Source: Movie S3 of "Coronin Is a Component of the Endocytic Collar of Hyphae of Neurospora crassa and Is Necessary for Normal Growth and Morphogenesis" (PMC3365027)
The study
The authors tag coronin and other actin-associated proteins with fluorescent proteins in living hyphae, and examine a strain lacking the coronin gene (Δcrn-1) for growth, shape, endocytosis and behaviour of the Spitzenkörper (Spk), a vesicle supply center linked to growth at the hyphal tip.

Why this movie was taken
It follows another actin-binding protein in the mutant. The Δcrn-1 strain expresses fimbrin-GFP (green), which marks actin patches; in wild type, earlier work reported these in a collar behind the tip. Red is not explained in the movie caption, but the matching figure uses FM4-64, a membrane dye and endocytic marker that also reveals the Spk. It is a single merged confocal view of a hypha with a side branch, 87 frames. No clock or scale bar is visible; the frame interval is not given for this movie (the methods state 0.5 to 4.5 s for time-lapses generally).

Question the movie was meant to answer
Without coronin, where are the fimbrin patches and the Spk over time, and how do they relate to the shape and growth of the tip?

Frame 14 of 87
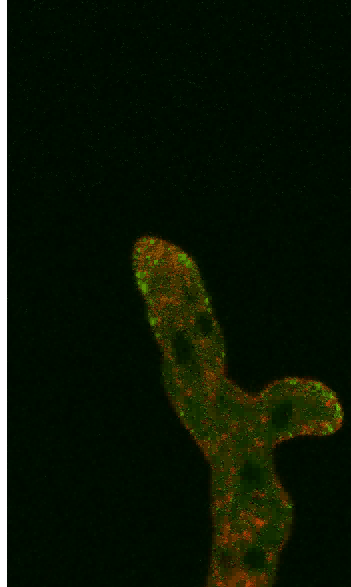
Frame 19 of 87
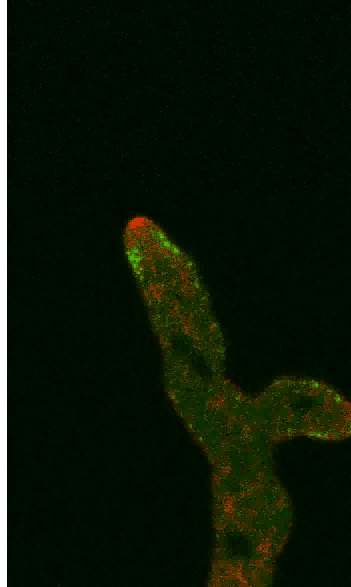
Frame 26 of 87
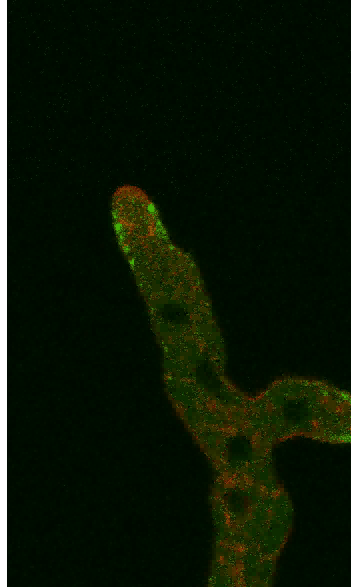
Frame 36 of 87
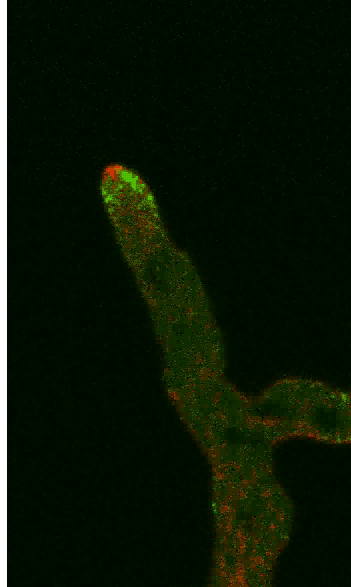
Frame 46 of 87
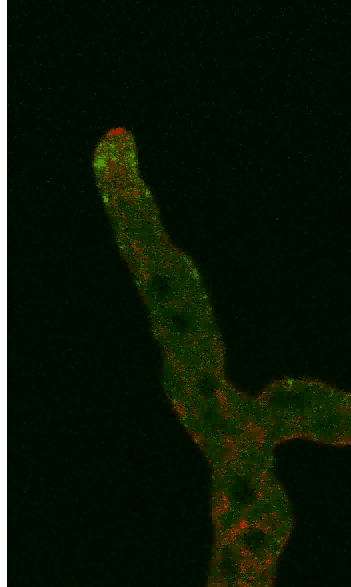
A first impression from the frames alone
Apical fimbrin caps recur with loose regularity, like a relaxation oscillator rather than random failures. Seen: fimbrin caps the apex starting near frames 6, 32, 54 and 74, so onsets are about 26, 22 and 20 frames apart. A compact Spitzenkörper returns near frames 19, 36, 63 and 86 (17, 27 and 23 frames apart). Capped periods vary much more, from a few frames to about twelve. Inference: if vesicle focus and endocytic actin inhibit each other with delayed feedback, losing coronin could turn a stable growth site into an oscillator. Repeated independent accidents should give more irregular onsets. Four events are too few to establish a period, the frames 42-46 episode is only partial, and the frame interval is unstated. Pulsed growth with periodic actin or calcium is known in other fungi and in tip-growing cells, but I do not know of this mutant being described this way.

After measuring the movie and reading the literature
Actin caps recur, but no clock is shown
In one growing tip of a fungus lacking coronin, endocytic actin covered the tip four times while growth slowed, but the spacing does not show a rhythm, and the repeated failure was already reported by the authors.

The clock was not shown: four caps in one tip give three intervals, and the tests for rhythm mostly came out against it. Neurospora hyphae normally keep a vesicle cluster, the Spitzenkörper (Spk), at the tip and a collar of endocytic actin patches behind it. In this mutant without coronin the first reader saw fimbrin caps return with loose regularity and proposed a relaxation oscillator.

The recurrence is real. Apical fimbrin rises to 71-96 in 4 of 4 episodes, from 32-44 in most uncapped frames, and the images agree. All four caps go with slow extension, 0.25-1.75 px/frame against 4.6 with a strong Spk.

The regularity is not robust. The quoted onsets mix an early stage for the third cap with a late one for the fourth. One rule for all gives 26, 26-27 and 14 frames, or 27, 21 and 15-19. Autocorrelation near 23-25 frames is not beyond correlated noise (p 0.14-0.38), though a simulated steady rhythm is found easily. One of eight tests, uncorrected, gave p 0.03. Random failures with a dead time of 8-12 frames match such evenness in 12-48% of draws. In the Lifeact mutant, Spk returns are 21, 6 and 16 frames apart. The first cap may not be independent, since the side branch was capped and recovered at nearly the same time. A noisy oscillator is not excluded.

Order was tested across 80 threshold combinations per cap. Spk loss comes before patch entry in every combination for caps 2 and 3, but in only 24 of 80 for cap 4, where it comes after in 40. Slowing also comes before, with or after entry in cap 4. So patches following failed secretion fits 2 of 3 testable caps, and cause is untested.

Wild type is not free of this: coronin caps the apex once in Movie S2, while the Spk persists in S6. These are too few hyphae to compare rates.

The source paper reports the recurrent Spk loss and patch relocation in this very movie, says 'intermittently' and, for Lifeact, 'periodically', and draws the alternation in Figure 11. Figure 5 and Figure S1 show the same on-off behaviour at uneven times. No interval analysis was found. The nearest other paper opened shows wild-type caps turning into collars as growth speeds up, without claiming cause, and oscillating tips are known in another fungus. What is left as new is only timing numbers from one tip. Timed recordings of many tips would decide the question.

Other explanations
(1) Relaxation oscillator by mutual inhibition (about 15%). For: alternation; one red-channel spectral test p 0.03, out of eight uncorrected tests; cap 4, where patches enter while the Spk is still bright at many thresholds, allows inhibition by patches. Against: autocorrelation peaks at lag 23-25 are 0.26-0.38, p 0.14-0.38 against AR(1) noise, while a simulated noisy 22-frame sinusoid gives 0.83; S4 is irregular. A drifting period would be missed, so this is not excluded. Intervals with CV 0.2-0.3 arise in 3-7% of Poisson draws, but 12-48% with an 8-12-frame dead time.
(2) Ordinary pulsed, calcium-linked tip growth, exaggerated without coronin (about 10%, may overlap with 1). For: known in other wild-type fungi. Against: no calcium data, no steady period.
(3) Shared start-of-imaging disturbance for cap 1: the side branch has apical patches in about f3-14 and regains its Spk at f15, near the main tip's f17. One coincidence, not repeatable because the branch leaves the frame. If real, two independent intervals remain (21 and 15-19, or 26-27 and 14).
(4) Focus drift, bleaching or display artefact as main cause (under 3%): red and green swap places, the outline stays sharp, and tip speed changes.

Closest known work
PMC3365027 (source, opened): same recurrence in the same movie; intervals not analysed.
PMC12387980 (From Cap to Collar, 2025, passages opened): nearest other paper. In wild type, a fimbrin cap with slow growth becomes a collar with faster growth (branches 2.23 to 12.00 um/min), and capped germlings lack a visible Spk; proposes that exocytosis displaces patches, causality not established. Same coupling; differs in being developmental and one-way.
PMC10522335 (eLife 2023, passages opened): oscillating tips in wild-type Arthrobotrys flagrans, chitin synthase period 125 +/- 37 s, calcium-dependent; cites Takeshita 2017 (not found in search, not opened). Different species, marker, no coronin.
PMC12422587 (Aspergillus endocytic actin; search abstract only).
Left as new: only the numbers for spacing, speed and order in this one tip.

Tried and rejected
Threshold scan for onsets. AR(1) surrogate tests with a sinusoid control, and interval CV against Poisson and dead-time nulls. Order of Spk loss, slowing and patch entry over 80 threshold sets for caps 2-4; a fixed order was not upheld in cap 4. Same tip measurement in S2, S4, S6, cruder in S5; the S5 branch trace is unusable before about f48. S2 speed swings every 6-7 frames were not interpreted: image edges suggest frame shifts. Frame interval for S3 was not recoverable, as the Fig. 5 fimbrin hypha does not match it.

